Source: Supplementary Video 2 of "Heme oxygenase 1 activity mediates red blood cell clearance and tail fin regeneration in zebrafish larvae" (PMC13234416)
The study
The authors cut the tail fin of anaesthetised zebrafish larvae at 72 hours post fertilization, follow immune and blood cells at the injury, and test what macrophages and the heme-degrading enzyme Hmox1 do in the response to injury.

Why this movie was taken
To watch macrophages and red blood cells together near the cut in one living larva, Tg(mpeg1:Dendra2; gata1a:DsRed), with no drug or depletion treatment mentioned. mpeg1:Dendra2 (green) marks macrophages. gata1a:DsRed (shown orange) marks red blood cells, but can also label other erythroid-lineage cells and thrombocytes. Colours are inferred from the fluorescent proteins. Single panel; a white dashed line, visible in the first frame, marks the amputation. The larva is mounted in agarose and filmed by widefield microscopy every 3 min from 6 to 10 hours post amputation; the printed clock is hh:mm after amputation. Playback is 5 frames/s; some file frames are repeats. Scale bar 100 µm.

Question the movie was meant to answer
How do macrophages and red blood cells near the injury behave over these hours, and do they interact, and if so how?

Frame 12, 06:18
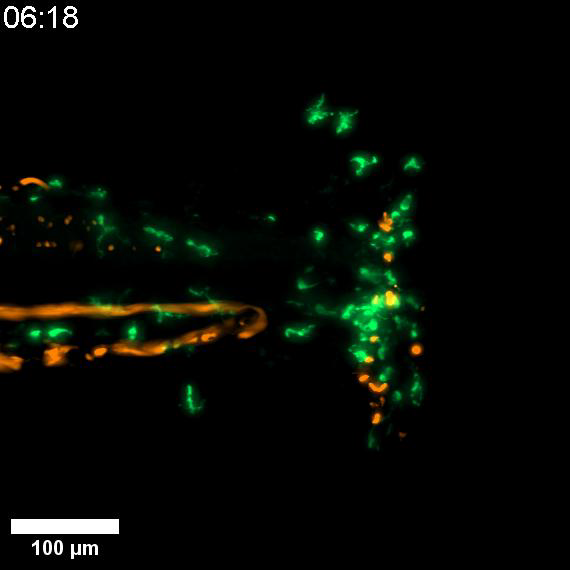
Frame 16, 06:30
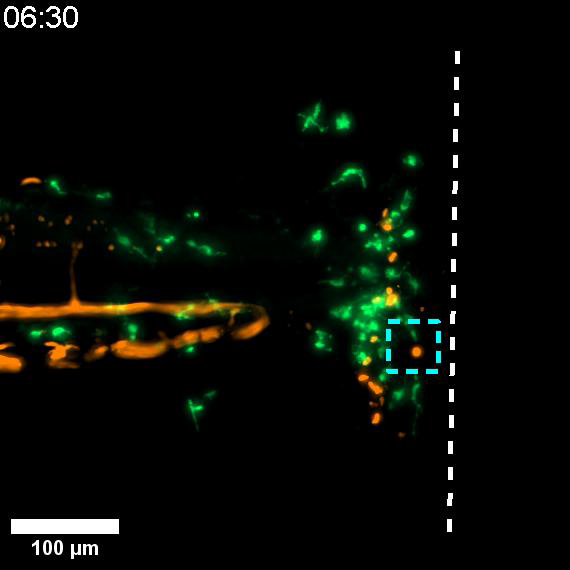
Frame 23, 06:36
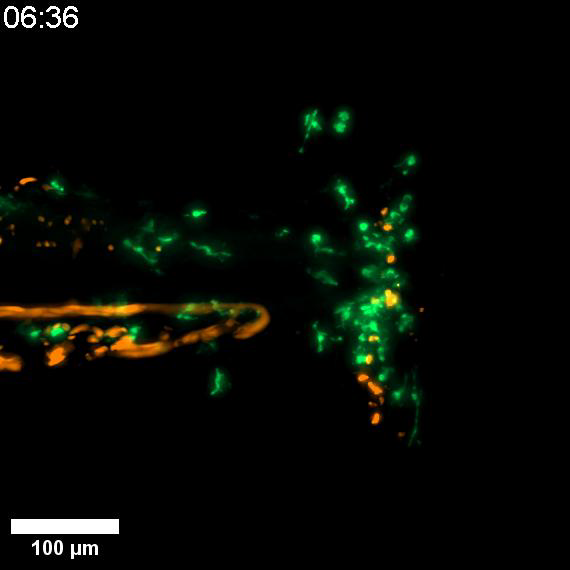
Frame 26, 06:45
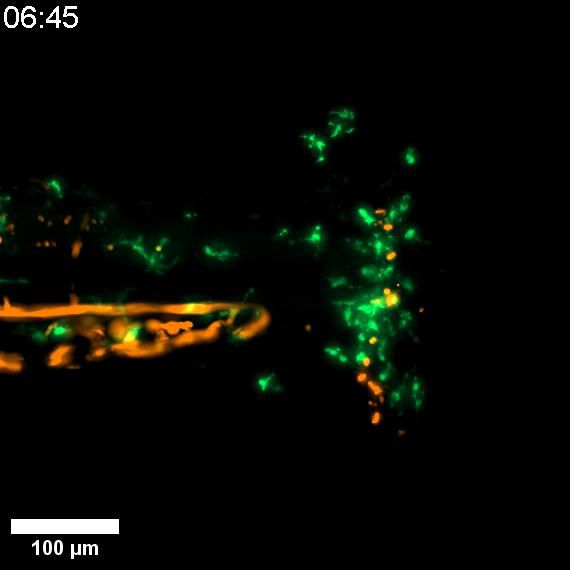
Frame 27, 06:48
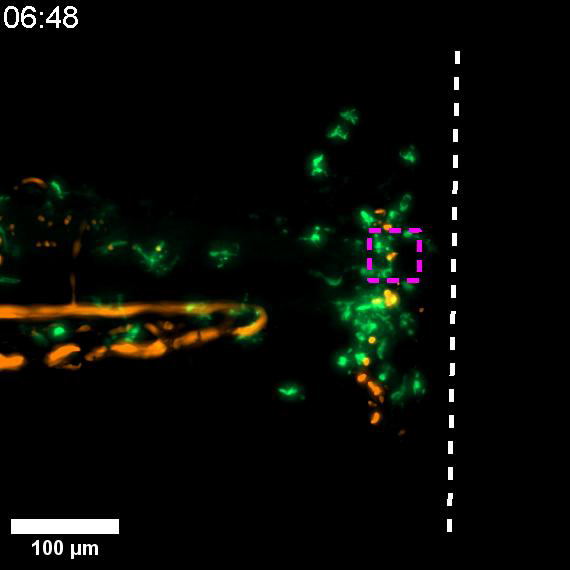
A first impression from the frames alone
A bright isolated red cell vanishes in one 3 min interval with no visible macrophage enclosing it. Frames: the cell is stable for half an hour, shifts about 6 µm as a thin macrophage process beside it withdraws at 06:33, and is gone by 06:36. No comparable DsRed body appears in any nearby macrophage. Inference: all-or-none loss fits lysis or expulsion from the wound better than engulfment, which should first keep the signal as a compact body. If it is lysis, macrophages may meet free haemoglobin as well as whole cells. Together with the boxed body that split, this suggests two routes of red-cell loss in one wound.

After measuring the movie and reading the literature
Lone wound red cell vanishes within three minutes
One bright, round red blood cell near a zebrafish tail cut keeps its brightness for half an hour, slips about 7 µm, and is gone by the next picture three minutes later; the authors already show this same cell and read it as bursting, though washing out of the wound cannot be excluded.

What cannot be tested comes first: the movie has no haemoglobin or membrane marker, no second depth, no frame between 06:33 and 06:36, and no companion movie with red-cell labelling. The cause of this loss is therefore undecided, and everything below concerns one cell in one larva.

The observation holds. From 06:00 to 06:33 the red body nearest the cut is round and steady in signal. It slips 7.1 px (about 6.6 µm) between 06:30 and 06:33, after steps of at most 2.7 px. By 06:36 its signal has dropped from 24,891 to 617 and stays there, while neighbours, drift and overall wound signal are stable. The freeze frames lie elsewhere.

One correction: the loss is not traceless. Two faint specks stand above matched nulls at 06:36 and 06:39 and fade into noise by 06:45 in the movie; they add about 1% of the cell's displayed red. Fig. 5B marks them and shows orange within a macrophage process at 06:45, which I could not confirm in the compressed movie.

Of five automated loss candidates in the movie, two are real: this cell, and the authors' magenta cell, which splits and fades over two intervals. Three were detection failures. All-or-none loss is thus 1 of 2, and 'two routes' rests on one cell each.

I favour lysis (about 48%) because signal vanishes at once with new specks and no displaced body. Floating away is nearly as likely (about 40%): the cell sits at the wound edge and moved just before it went, and the specks lie nearer its earlier site. Against that, two touching bodies also show jumps and stay, and no displaced or blurred cell is seen, although black clipping weakens that test. Fig. 5B also shows faint specks before the loss, so specks are weak evidence for rupture. Engulfment of the whole cell is unlikely. That macrophages meet free haemoglobin is inference.

The finding is in the source paper: the cyan box is the authors', the text reports sudden disappearance 'consistent with localized hemolysis' without direct phagocytosis, Fig. 5 shows both cells, and the Discussion raises released haemoglobin. Figs 1, 4, 6 and S7 give population counts, not single-cell fates. What remains is small: the legend times the loss one interval early, and expulsion was not found among the explanations searched. The nearest other paper opened, on zebrafish brain haemorrhage, shows macrophages engulfing dying brain cells, a different event.

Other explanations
(1) Detachment and floating out of the wound or imaged depth, about 40%, untested. FOR: nearest body to the cut, in a dark macrophage-poor pocket, with its own largest step (7.1 px against at most 2.7 px) just before loss. AGAINST: flux and size unchanged at 06:33; no displaced cell or defocus halo seen, though black clipping and a narrow field weaken that. Two other detections also jump (11.6 and 6.9 px, touching cells that merge in the threshold) and stay, and separate bodies step up to 3.9 px, so a jump alone does not show release. (2) Whole-cell engulfment, about 7%. AGAINST: no compact red body in a nearby macrophage afterwards. (3) Focus, drift, bleaching or file artefact, about 5%. AGAINST: stable neighbours, and the cell stays absent.

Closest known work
PMC13234416 (opened, source paper): same cell, same event, same hemolysis reading, same two patterns, plus debris uptake. Left as new: only the quantification, the legend timing mismatch, and expulsion as an unexcluded rival. PMC6234746 (opened by keyword passages), nearest other paper opened: zebrafish larval brain haemorrhage with gata1:DsRed, where macrophages are filmed engulfing annexin-V+ dying brain cells; it does not show abrupt single red-cell loss in those passages. PMC12771552 (abstract only): adult zebrafish cerebral erythrophagocytosis. PMC6171960 (abstract only): macrophage haem-iron recycling during hemolysis in zebrafish kidney.

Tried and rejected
Repeated or spliced frames at 06:33-06:36; tissue drift; global dimming or focus change; hidden relocation in the wound; a visible defocus halo; a compact engulfed body. Three further 'lost body' detections rejected as threshold or merging failures after checking their signal. The same detector recovered the authors' magenta loss, so it can find a known case. My earlier use of the movie for pre-existing specks below the cell is withdrawn.

